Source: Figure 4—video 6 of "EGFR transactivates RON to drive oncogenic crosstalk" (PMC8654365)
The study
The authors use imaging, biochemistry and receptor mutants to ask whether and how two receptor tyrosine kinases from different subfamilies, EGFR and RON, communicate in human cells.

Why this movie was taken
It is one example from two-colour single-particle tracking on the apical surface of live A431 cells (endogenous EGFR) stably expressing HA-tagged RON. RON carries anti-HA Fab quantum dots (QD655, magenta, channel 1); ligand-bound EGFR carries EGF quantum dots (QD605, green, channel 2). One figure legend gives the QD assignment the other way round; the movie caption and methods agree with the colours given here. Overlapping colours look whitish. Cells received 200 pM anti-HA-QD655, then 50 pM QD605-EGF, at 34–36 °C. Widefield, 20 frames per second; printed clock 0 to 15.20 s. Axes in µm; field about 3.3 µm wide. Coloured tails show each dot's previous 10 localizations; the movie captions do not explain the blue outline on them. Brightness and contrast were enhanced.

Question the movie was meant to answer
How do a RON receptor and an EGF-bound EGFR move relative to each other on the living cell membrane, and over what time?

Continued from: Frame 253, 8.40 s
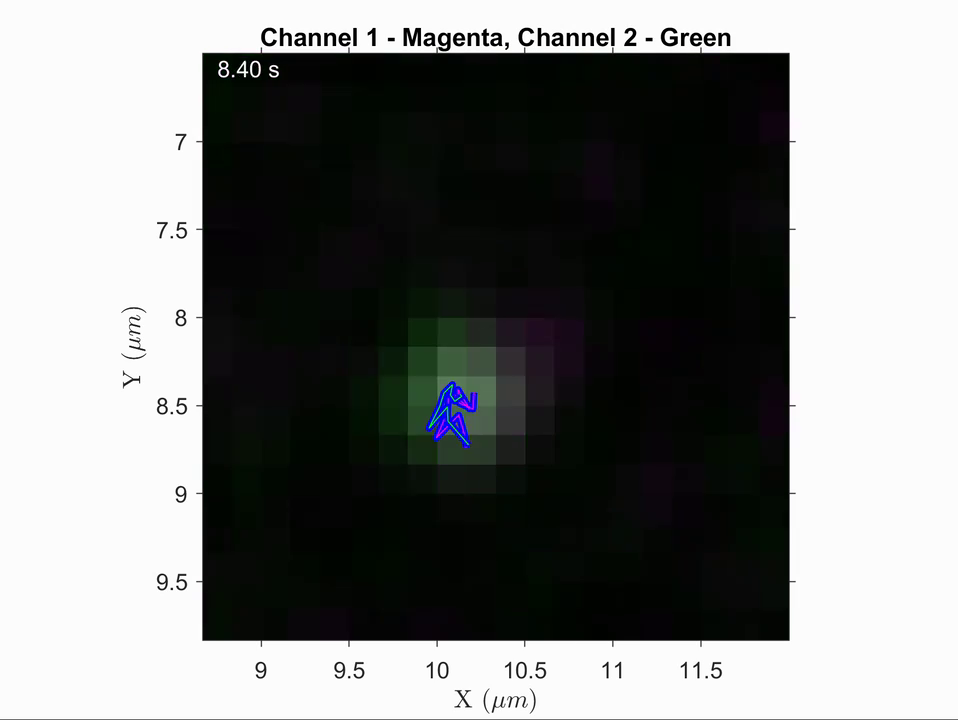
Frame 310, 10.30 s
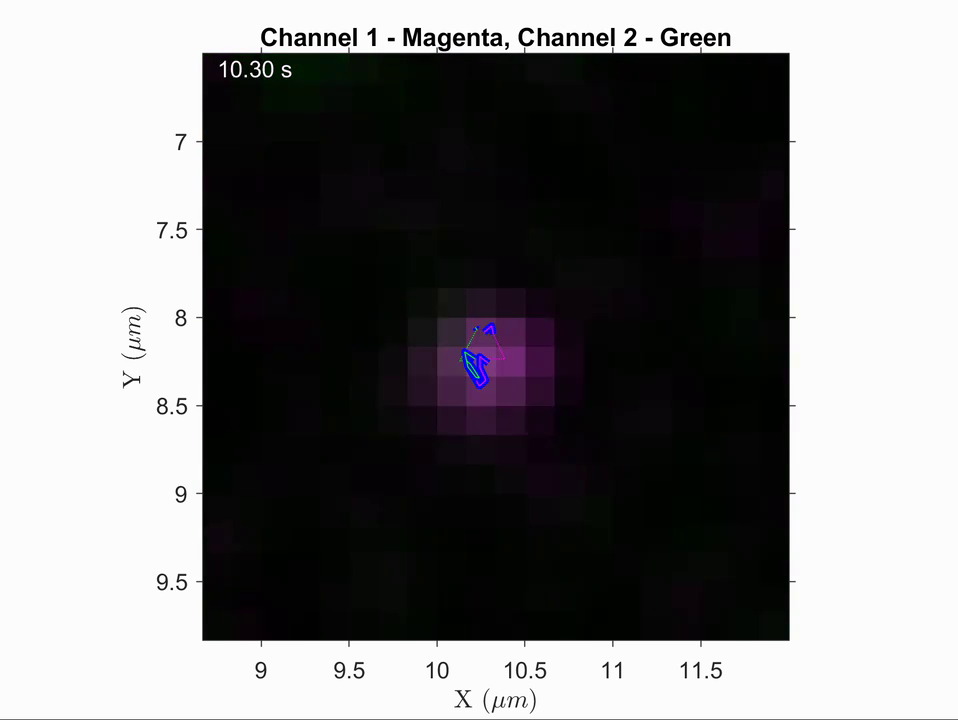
The EGF-bound EGFR and RON probably remain one loosely held complex, making another joint excursion from a patch they do not leave. Until 9.65 s both stay within about 0.4 µm. Then, from 9.65 to 9.80 s, they run roughly 0.3 µm in parallel about 0.1 µm apart, and their joint signal is partway back by 10.00 s. On that return the thin parts of the two tracks bulge to opposite sides, but they belong to different moments: RON is placed when EGFR is dark at 9.85 s, EGFR when RON is weak at 9.90-9.95 s. Whenever both are bright, their centres stay within about 0.1 µm, 0.03 µm at 10.00 s, so the bulge gives no evidence of loosening.

RON is bright at 9.05 s, dark at 9.20-9.40 s and back within 0.1 µm of EGFR by 9.45 s; at 10.30 s EGFR's signal is the weaker instead. Such alternation at one site again favours quantum-dot blinking over exchange.

An EGFR spot is bright near the lone EGFR's last position at 8.70 s, so blinking or exit explains its absence better than EGF loss. It then moves out and hovers at the field's edge.

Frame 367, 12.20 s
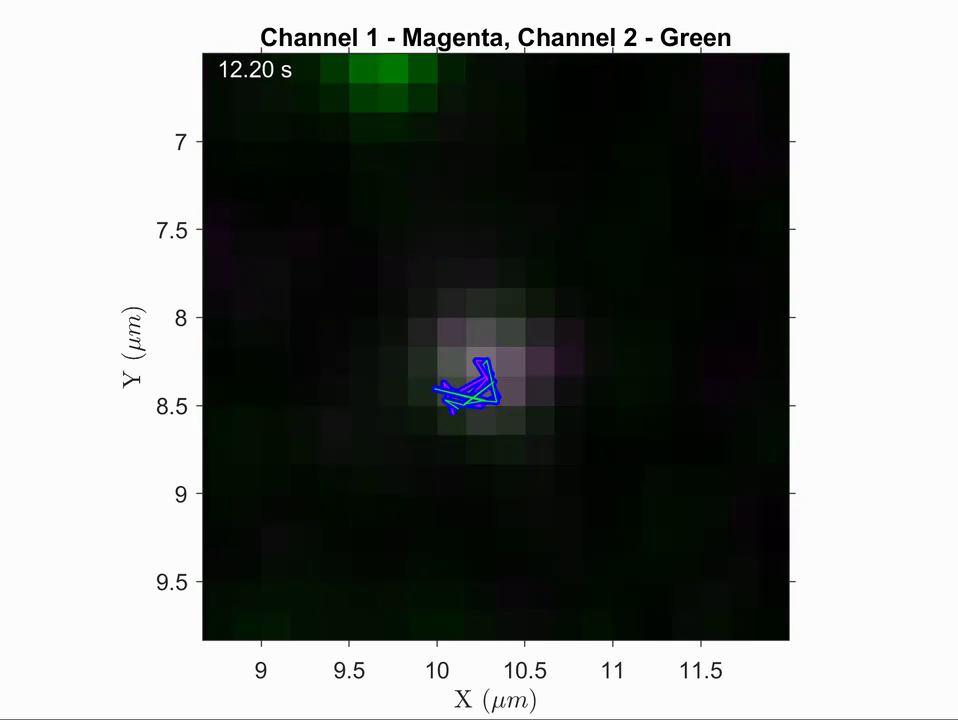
The EGF-bound EGFR and RON remain together for these 1.9 s, probably as one complex, and show a second quiet spell followed by renewed movement. Until about 11.05 s both stay within roughly 0.2 µm with short steps, much as they did between 3.5 and 5.4 s. The complex then loosens its hold on the site, not on its partner: it wanders across about 0.35 µm and, at 12.00 and 12.05 s, leaps about 0.26 µm out and back in consecutive steps that EGFR and RON make together. Switching between arrest and movement within a stable boundary suits brief capture inside a corral, or a flexible tether, better than rigid anchoring; single EGFRs elsewhere also show stop-and-go motion (PMC3857351).

EGFR's signal recovers by 10.40 s. RON's is weak at 11.35-11.50 s, but the two centres stay within about 0.1 µm and both are strong by 11.85 s. Blinking still explains this more simply than exchange.

An EGFR is bright at the field's edge by 12.10 s, nearly 2 µm from the pair; it may be the lone EGFR returning or another arriving.

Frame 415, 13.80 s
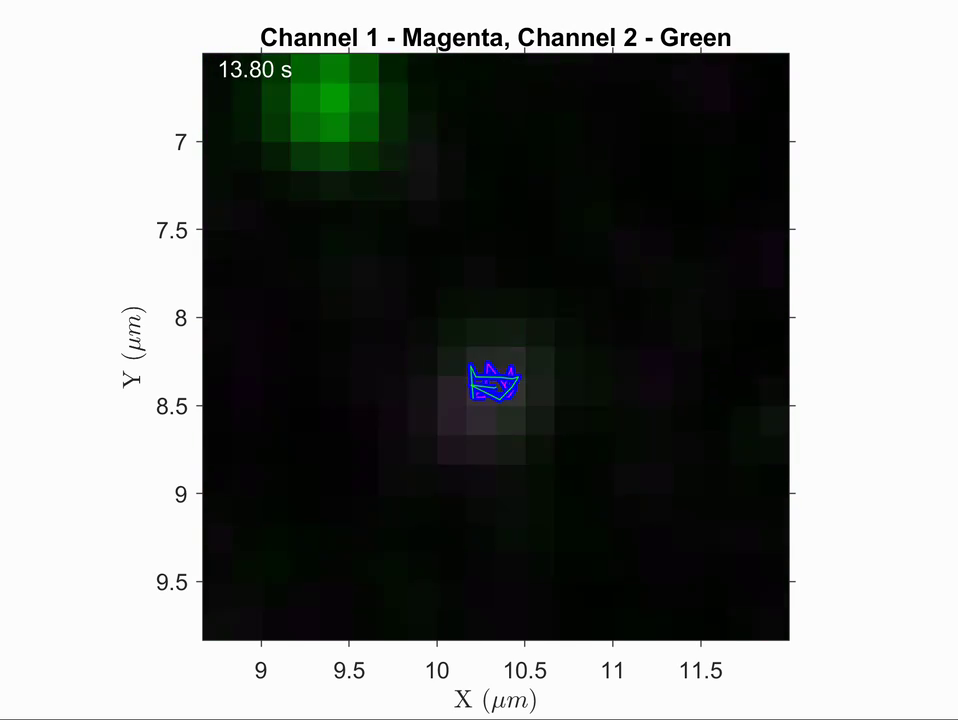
The EGF-bound EGFR and RON probably remain one complex in the same small corral, moving within it without escaping. Their joint signal shifts about 0.3 µm by 12.45 s and is about halfway back by 12.75 s. At 12.75-13.00 s it is briefly quiet, the tails shrinking to under 0.2 µm with RON's about 0.1 µm to one side of EGFR's. At 13.05 s both leap about 0.27 µm out and at 13.10 s they leap back; by 13.55 s both have moved about 0.2 µm to another part of the patch, where they stay until starting back at 13.70 s. A small persistent offset could come from the separate probes or localization error, so it does not show loosening.

EGFR's signal is the stronger at 12.45 s and RON's at 13.55 s, but at 13.80 s both dim together at their shared site. The other EGFR is then close to its brightest, so a general focus loss is unlikely. Coincident blinking or a local inward movement of the membrane could explain it; one dim moment is no evidence of endocytosis.

That other EGFR fades at the field's edge by 13.00 s, then re-enters and moves about 0.4 µm from 13.30 to 13.80 s, along a path the pair does not follow.

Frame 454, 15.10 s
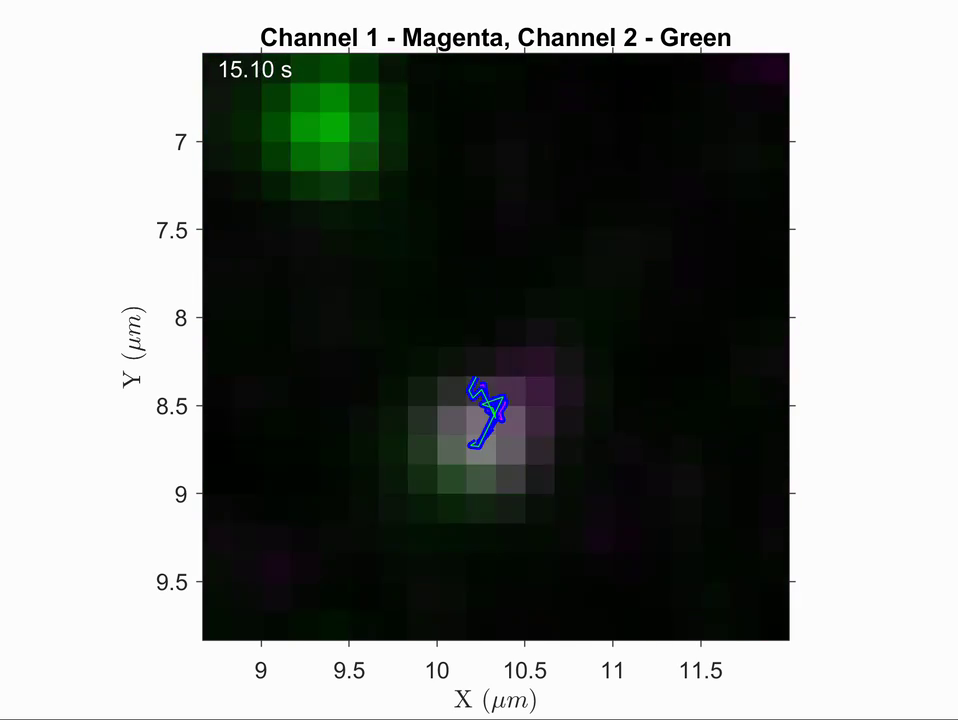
The EGF-bound EGFR and RON probably stay in one complex to nearly the end of the record, and the site holding them remains flexible. Both signals are recovering by 13.85 s, so the joint dimming was transient and gives no sign of endocytosis. EGFR then goes dark at 14.30-14.35 s while RON moves about 0.3 µm; EGFR returns over RON at its new position, within about 0.02 µm, at 14.40-14.45 s. Blinking on an EGFR that made the same move explains this best. The pair swings about 0.25 µm and back by 14.65 s, then at 15.00 s takes a single joint step of about 0.3 µm. That step brings it back to ground it had already visited at 7.90 s, so it looks like movement within the old boundary rather than escape.

At 15.10 s a weak RON signal extends about 0.4 µm behind the pair while RON also overlaps EGFR. EGFR shows no matching smear, so movement of the pair during the exposure is unlikely; a second labelled RON passing by fits better, and it does not show dissociation.

The other EGFR stays mostly bright and wanders less than 0.3 µm, so it is now no more mobile than the pair. About 15 s of repeated shared movements favour coupling over a passing encounter, though one pair cannot establish direct binding.

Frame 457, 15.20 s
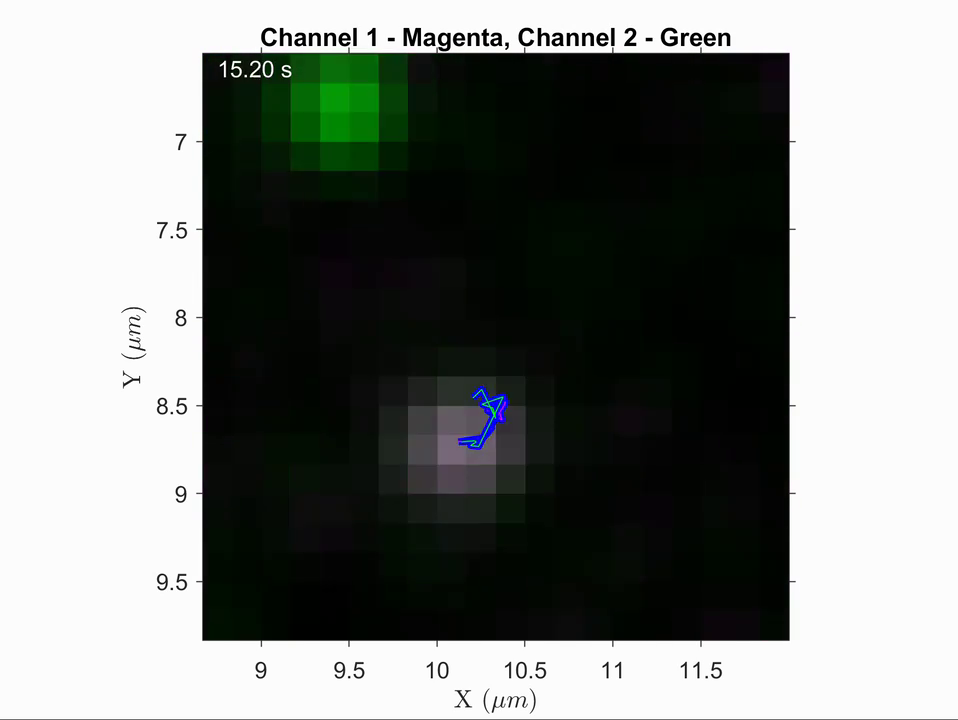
The EGF-bound EGFR and RON end the record still together, their centres within about 0.05 µm, so their association, probably as one complex, outlasts the movie and its true lifetime remains unknown. RON's share weakens at 15.15 s and recovers at 15.20 s over EGFR, while their joint signal shifts only about 0.1 µm, little more than jitter. Probe flicker fits this better than unbinding and rebinding within 0.05 s. The pair stays near a spot it had reached before, so the record gives no sign that it has left its corral.

The weak RON signal behind the pair is gone by 15.15 s. Its brevity gives no support for a lasting second RON there, though blinking could hide one.

Fifteen seconds of largely shared turns would leave ample time for kinase domains to meet, so EGFR could plausibly phosphorylate RON. This movie reports position only: it shows neither phosphorylation nor whether the receptors touch directly, belong to a larger cluster, or are linked by other proteins. Such a link is plausible, since in other carcinoma cells syndecans hold EGFR and RON in one complex (PMC9190016).

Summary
In the plasma membrane of an A431 cell, one EGF-bound EGFR and one RON probably travel as members of one complex. They already overlap at 0.00 s, so their meeting was not recorded. Whenever both are bright, their centres lie typically 0.06 µm and never more than 0.18 µm apart, close to localization error. They share turns such as the loop at 1.55-2.50 s, the out-and-back leaps at 2.80-3.00 and 12.00-12.05 s, and the zigzag at 7.75-8.25 s. The pair keeps to a patch about 0.7 µm across for the whole record, alternating quiet spells (3.5-5.4 and 10.3-11.05 s, within about 0.2 µm) with spells of joint steps of 0.1-0.3 µm. A corral or flexible tether could hold them this way. Either signal can vanish, RON's for about 0.65 s (6.65-7.30 s), then return within about 0.1 µm of its partner, as quantum-dot blinking would produce. The pair is still together at 15.20 s. A second EGFR without detectable RON moves almost independently, arguing against common membrane drift.

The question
The movie answers the question for one pair. This EGF-bound EGFR and RON stay close and move together, with mostly hindered, back-and-forth motion, for at least 15.2 s apart from dark gaps in which one path is unmeasured. Their 50 ms steps are strongly correlated (about 0.83 along each axis), in every third of the record, whereas the pair's steps and the other EGFR's are only weakly so (0.1-0.2). In a companion movie of an EGFR-RON complex breaking apart, the two centres part to about 0.5 µm and the tails lose their outline; neither happens here. The start and end of the association fall outside the record, so 15.2 s is a minimum, not a lifetime. A shared corral alone is unlikely to give such matched steps but is not strictly excluded. One pair cannot show how common this is, whether EGF is needed, whether contact is direct, or whether RON is phosphorylated.

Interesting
1. The complex stops and goes: it is nearly arrested at 3.5-5.4 and 10.3-11.05 s and mobile before and after each. Single EGFRs elsewhere show similar stop-and-go motion, with immobile spells in clathrin-coated pits (PMC3857351, PMC4648588), so brief capture of the whole complex is plausible. I am confident of the two quiet spells, not of their cause. Tracking with labelled actin and clathrin, with and without latrunculin, would test it.

2. RON does not simply slow EGFR. The EGFR without detectable RON ranges farther than the pair at 3.15-5.60 s, but less far at 7.45-8.25 and 13.6-15.2 s. Local membrane surroundings and momentary state may matter more than RON, and unlabelled partners may be present. Confidence is low from two particles; diffusion coefficients from many paired and single tracks, with RON expression varied, would test it.

3. RON and EGFR rejoin view within about 0.1 µm after every dark gap, even when the pair has moved 0.2-0.3 µm meanwhile (7.35 and 14.40 s). This fits a link that survives the gaps, direct or through a bridge such as the syndecans that hold EGFR and RON together in other carcinoma cells (PMC9190016). Confidence in continuity is fairly high, in the nature of the link low. Disrupting syndecan docking while tracking pairs would test the bridge.

